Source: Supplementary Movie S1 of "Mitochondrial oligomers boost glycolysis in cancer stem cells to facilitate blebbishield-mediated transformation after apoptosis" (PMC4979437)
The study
The authors treat cultured human RT4v6 bladder cancer cells with death ligands (TNF-α, TRAIL or FasL) combined with a Smac mimetic, AZ58, a small molecule that lowers the inhibitor-of-apoptosis protein c-IAP2. The combinations are used to induce apoptosis, and the authors study what becomes of the treated cells and which proteins are involved.

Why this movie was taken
It is part of the tests of the role of caspase-3. Two fields are shown side by side, as labelled: left, TNF-α + Smac mimetic; right, the same plus DEVD-fmk (z-DEVD-fmk, a caspase-3 inhibitor). Doses given in the methods are TNF-α 17 ng/ml and z-DEVD-fmk 20 µM. Time-lapse on an Olympus IX81 at 37 °C and 5% CO2; greyscale, and no fluorescent marker is described for it. The paper does not name the cell line for this movie specifically, but the related experiments use RT4v6. Frame interval, total duration and scale are not given; there is no printed clock or scale bar.

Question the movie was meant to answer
How do the shape and integrity of the cells change over time under TNF-α plus Smac mimetic, and does inhibiting caspase-3 make any difference?

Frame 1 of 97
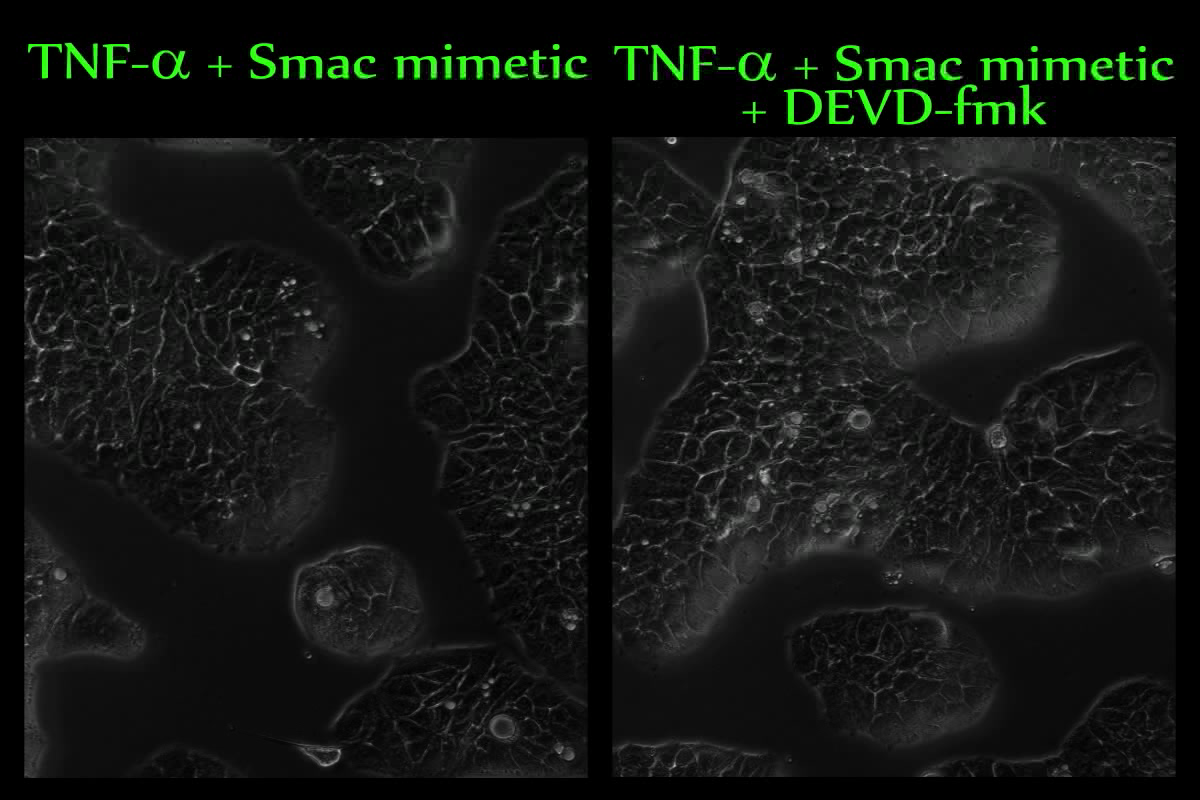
These are epithelial bladder cancer cells, probably RT4v6, growing as cohesive islands in which each cell is held to its neighbours by junctions and the margin spreads over the dish. In other work, TNF-α binding to TNFR1 usually favours survival: c-IAPs ubiquitinate RIPK1 in the receptor complex, supporting NF-κB signalling. When a Smac mimetic removes c-IAPs, RIPK1 can instead assemble with FADD and caspase-8, which activates caspase-3. Caspase-3 then cleaves cytoskeletal regulators, adhesion proteins and nuclear substrates, driving contraction, blebbing and fragmentation. DEVD-fmk blocks that executioner step, though it can also hit caspase-7 and, less strongly, other caspases, so the comparison asks which shape changes need DEVD-sensitive proteases.

At this point both cultures look largely alive and intact. Cells lie flat and tightly packed, with continuous borders forming a mesh across each island, and several islands extend thin, smooth lamellae at their free edges, as attached, spreading epithelium does. A few rounded, refractile cells and small clusters of bodies sit on or among the sheets in both fields; these could be dividing cells, loosely attached cells or scattered early deaths, and one frame cannot separate them. Neither field shows widespread blebbing or island collapse, so the treatments have not yet visibly diverged.

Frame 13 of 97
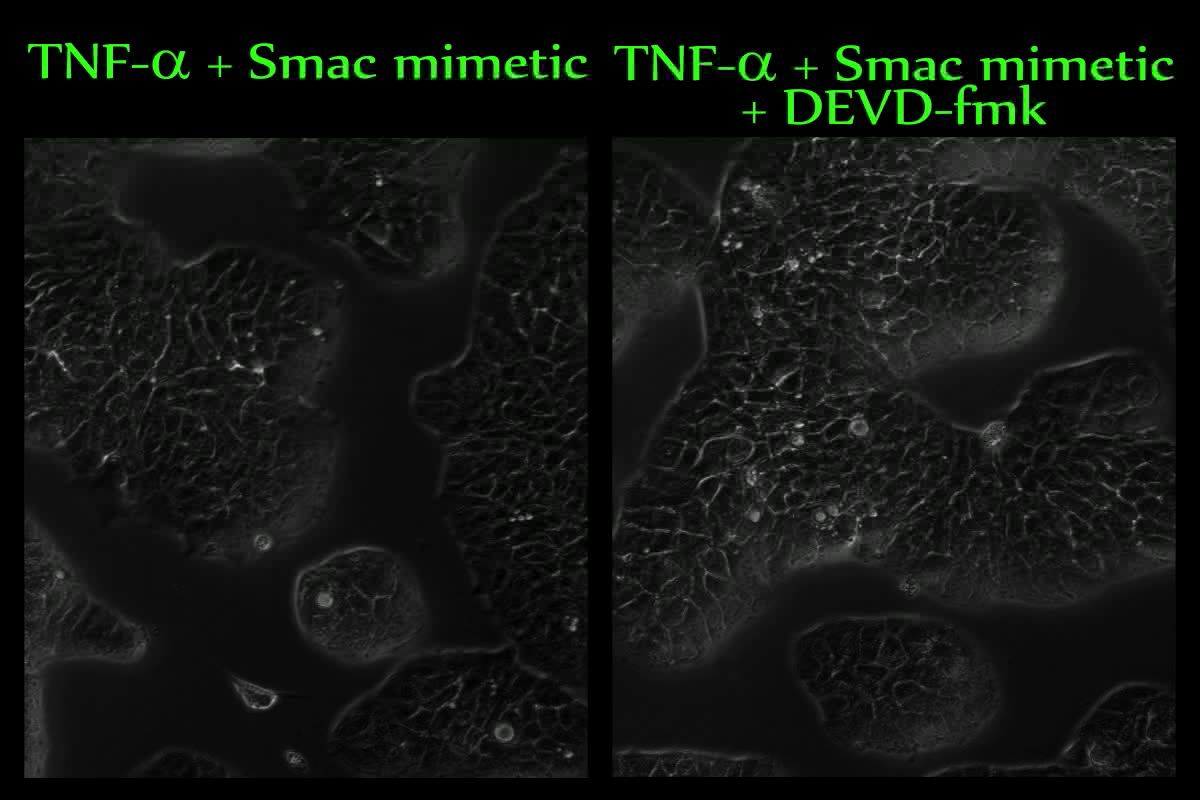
Both cultures are still in a lag phase: the epithelium keeps its junctions and stays spread, so TNF-α plus Smac mimetic has not yet pushed most cells into execution. Island outlines change little and the mesh of cell borders stays continuous in both fields. Initiator signalling could already be building within these cells, but shape cannot show that.

The cells remain active. Without inhibitor, the raised edge of the upper island flattens, which takes working actin and adhesion. A lone elongated cell leaves the lower island, but nearly all its travel, more than its own length, falls between the first two frames, with its thin processes carried along; afterwards it only creeps. A longer first interval, or passive release and drift, could explain this as well as crawling. With DEVD-fmk, one cell inside the large sheet takes on a rounded outline, then loses it as a bright line appears across it, and a cell at the edge of the round island rounds up and flattens again. These may be divisions, though cytokinesis is not proven.

Several of the large round bodies noted earlier persist in both fields, making mitosis less likely for those; they may be vacuoles or rounded or dead cells. No caspase-3-dependent difference is visible yet.

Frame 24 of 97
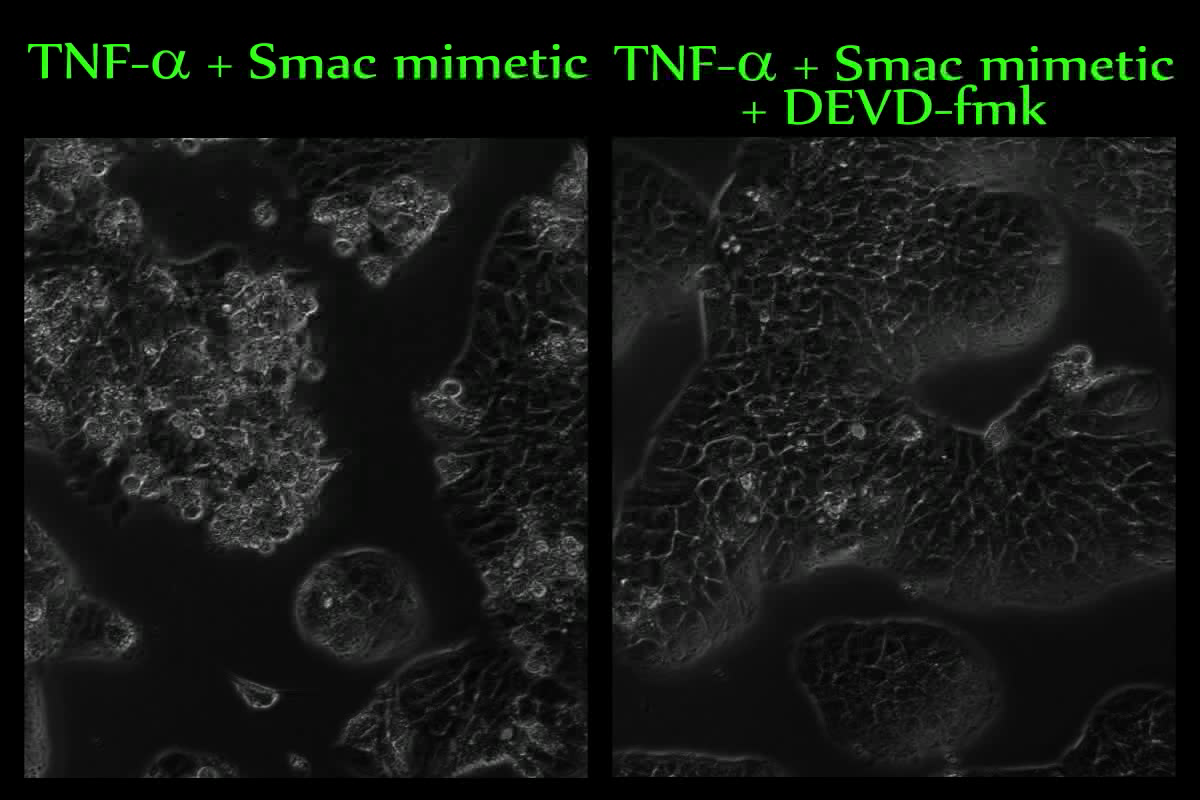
The culture without inhibitor has left its lag and entered execution. From about frame 18, small groups of cells near the free edge of the large island round up and bleb. Death then appears at further sites across the island until most of it is a heap of blebbing cells, its lamella withdrawn and its junctional mesh lost. The upper island contracts into clumps, and the right-hand island follows in patches. The abrupt onset after a long quiet phase fits switch-like caspase activation. In other cells, caspase-3 cleaves ROCK1, and the resulting actomyosin contraction drives blebbing. The patchiness probably reflects cell-to-cell differences in threshold, perhaps with contracting cells pulling on neighbours. The small round island and the lone cell have not collapsed.

With DEVD-fmk, the first deaths start almost as early: a cluster at the upper margin of the right arm rounds and blebs by frame 20, and by frame 24 smaller foci appear in the lower-left lobe and within the lower sheet. What differs is the spread. Most epithelium keeps its borders and margins, so DEVD-sensitive caspases appear necessary for rapid, general collapse more than for the first isolated deaths, which may come from residual caspase activity.

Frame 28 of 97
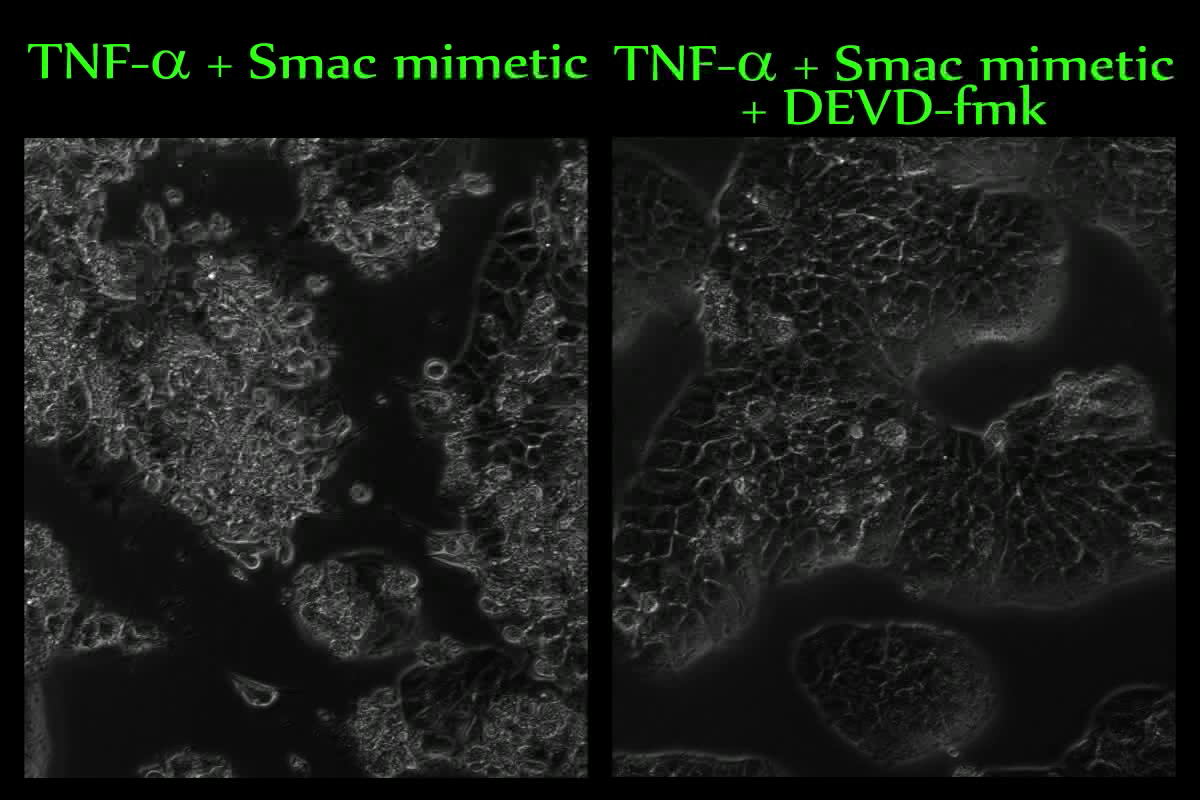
Without inhibitor, execution reaches cells that had held out, while the large island passes from local blebbing to general disorganisation. The small round island fails at one side first, then at the opposite edge, leaving a quieter zone between. The lower-right island likewise collapses from both flanks around a core that keeps its mesh. These separate starts suggest cells crossing their own caspase threshold more than one wave passing cell to cell. In the large island, distinct clumps merge into a seething mass; its margin pushes out rounded and elongated lobes, and a few round bodies lie free in the gaps. Probably cleaved adhesion proteins and a weakened cortex are loosening the cells, yet most stay together. The lone cell keeps its elongated, bright-rimmed shape.

With DEVD-fmk, the first blebbing cluster now involves the adjoining oval lobe, and a new one arises at the sheet's left margin and extends inward, while the earlier foci in the lower sheet and lower-left lobe persist. Most junctions also persist, so inhibition restrains the collapse but is leaking, through residual caspase-3 or DEVD-insensitive proteases.

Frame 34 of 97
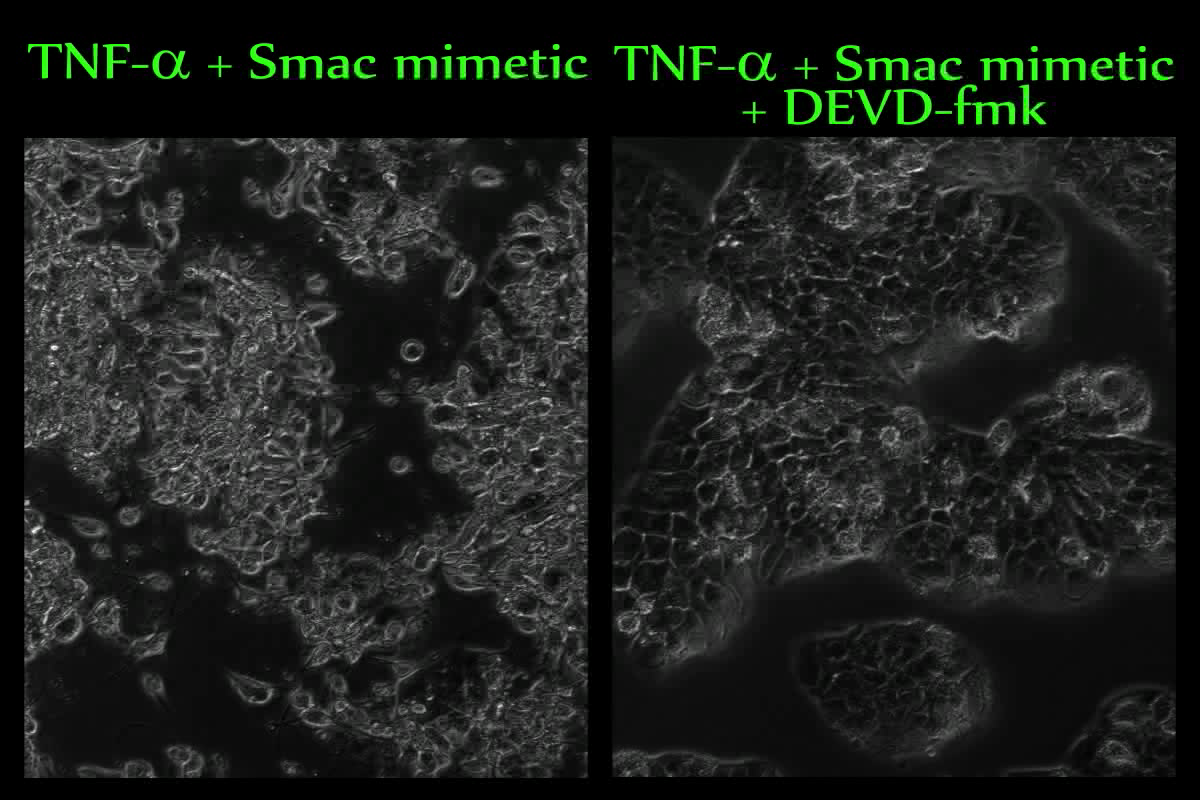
Without inhibitor, execution now reaches nearly all the epithelium that had held out. In the right-hand island, the last flat mesh breaks into rounded, blebbing cells within a few frames, its smooth margin surviving briefly as a thin arc before fading. The small round island loses its quiet zone and outline, its cells mingling with those of the neighbouring islands, and the core of the lower-right island has mostly lost its mesh. In the large island, coarser rounded and elongated lobes replace much of the fine blebbing. Blebs may be enlarging or merging, or loosened cells separating; these images cannot tell which. The lone cell keeps its tapered shape, perhaps because its threshold is higher, though loosened cells now reach its side.

With DEVD-fmk, leakage widens. New foci appear along the right arm, in the upper sheet and at the upper lobe's free edge, where the lamella pulls back, while the oval lobe gathers into large round bodies. Intact mesh still surrounds many foci and the round island holds, so inhibition probably delays and scatters execution rather than preventing it.

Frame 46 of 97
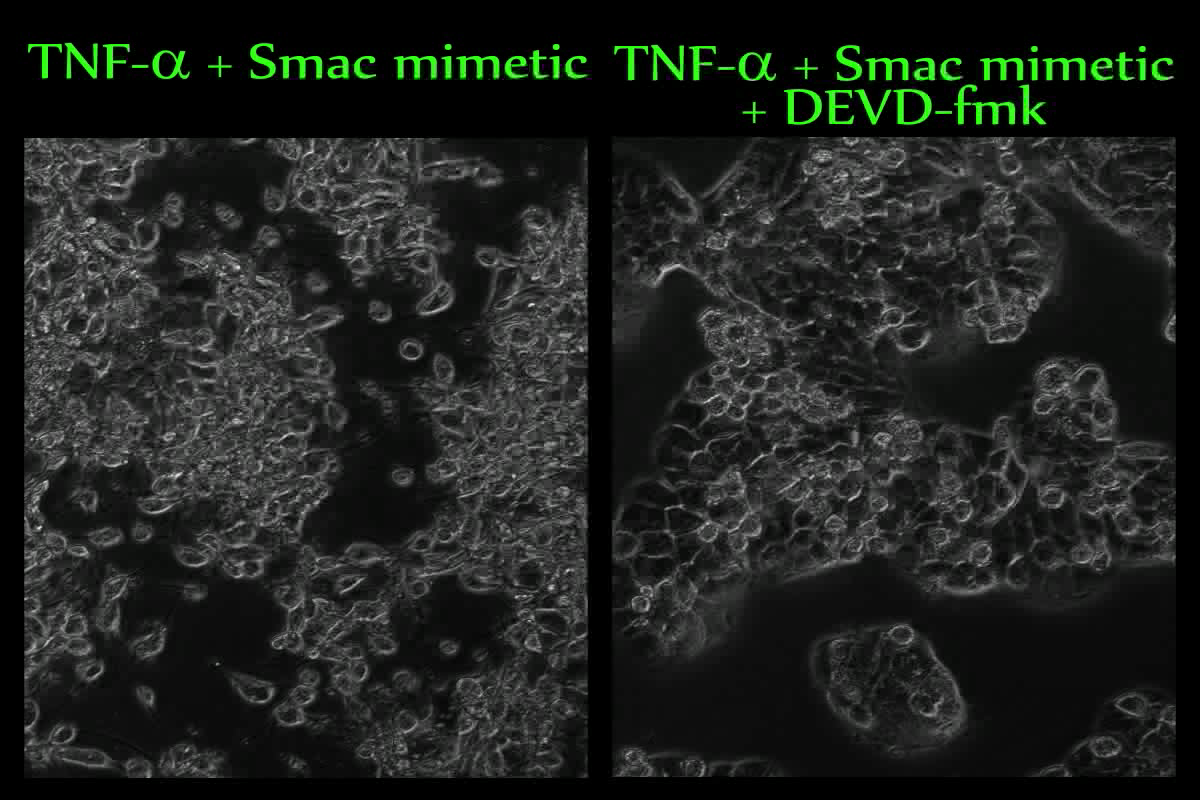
Without inhibitor, the culture has passed its fast collapse and is slowly loosening. No flat sheets re-form, and the large mass keeps its overall footprint while its contents rearrange. Discrete rounded or elongated bodies, many about cell-sized, stand out at its margin, and more lie free in the gaps, including one that comes to rest beside a persistent round body. Probably weakened adhesion is letting cells or large fragments come apart without wholesale disintegration; outline alone cannot say whether any remain viable. The teardrop-shaped lone cell hardly changes.

With DEVD-fmk, delayed rounding now spreads through much of the epithelium. Mesh gives way to clusters of smooth, refractile cells, the oval lobe resolves into separate globes, and the round island draws in its lamella and shrinks behind a sharp edge. Yet islands stay cohesive and shed few bodies, so inhibition may spare adhesion more than it prevents contraction. Residual caspases, or caspase-8 acting upstream, could drive this; necroptosis is possible but not shown.

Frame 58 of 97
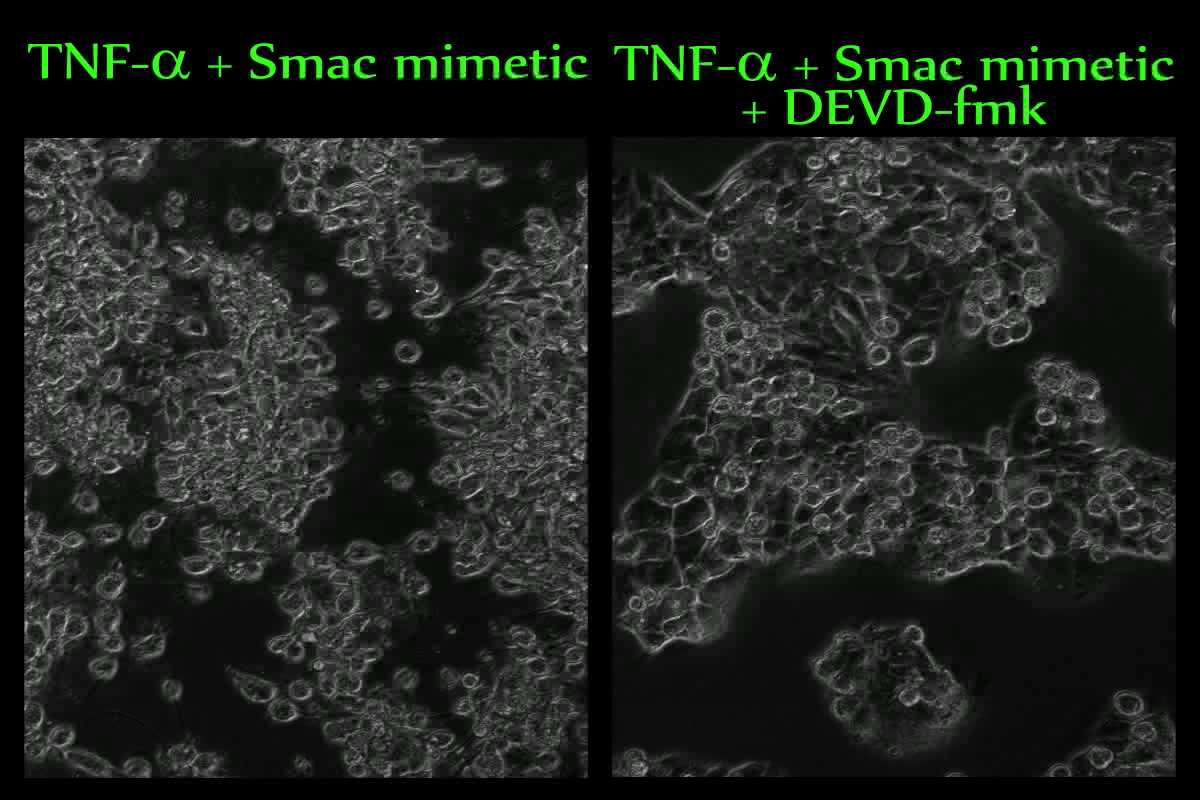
Without inhibitor, the tissue keeps coming apart by separation rather than by new collapse. A cleft opens and widens between the large mass and the cells on its left flank, while the lower islands thin into looser groups of cell-sized bodies, many smooth and round. Elongated bodies splay from the right-hand island's margin. Probably weakened junctions are yielding to residual contraction, although slow settling or drift could also part loosened cells. The teardrop-shaped lone cell still persists.

With DEVD-fmk, contraction advances, but most epithelium remains joined. The upper lobe withdraws its thin lamella and gathers its edge into a clump of round cells; the lower-left lobe's faint skirt retracts, and the round island becomes a knobbly cluster. Cells bridging the upper sheet and right arm become spindle-like, suggesting tension transmitted through surviving contacts. Large polygonal cells at the left margin retain clear borders. Inhibition is therefore preserving cohesion better than spreading, consistent with delayed, incomplete execution; viability remains unknown.

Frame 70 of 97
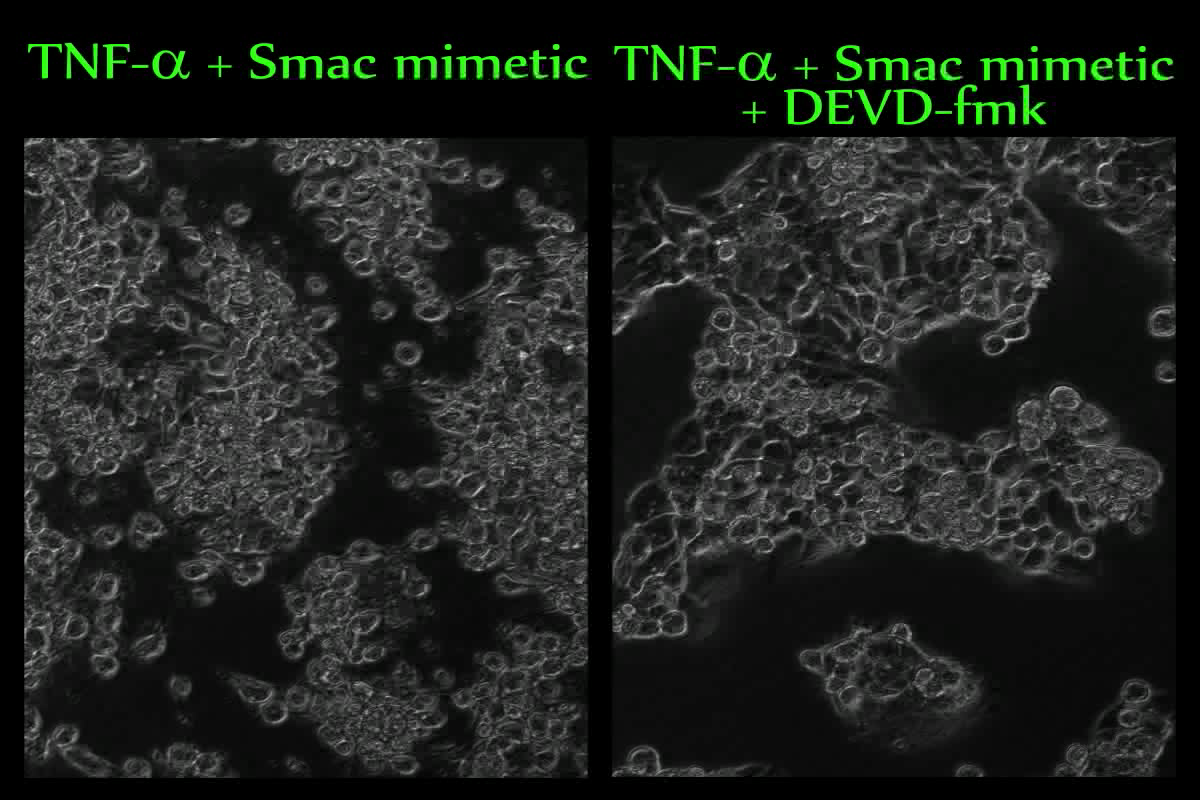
With DEVD-fmk, contraction now moves whole pieces of epithelium because cells remain joined. The right arm first becomes more crowded and patchily blebbed. Late in the interval its far end pulls inward into a rounded stump, while the neighbouring clump of globes is drawn against it. Substrate attachment probably yielded before cell–cell attachment. The lower-left lobe narrows as its large polygonal cells are drawn in, and the round island becomes angular. In the upper lobe, the edge clump is partly incorporated into polygonal mesh behind a taut concave margin, so earlier rounding did not always mean separation; surviving cells may be spreading there. One marginal cell still blebs.

Without inhibitor, loosening is no longer one-way: the lower-middle cells gather into compact, rounder clusters, and bodies now partly bridge the recent cleft. Residual adhesion or contractility could do this, though passive settling is possible and survival is unproven. The lone teardrop cell persists.

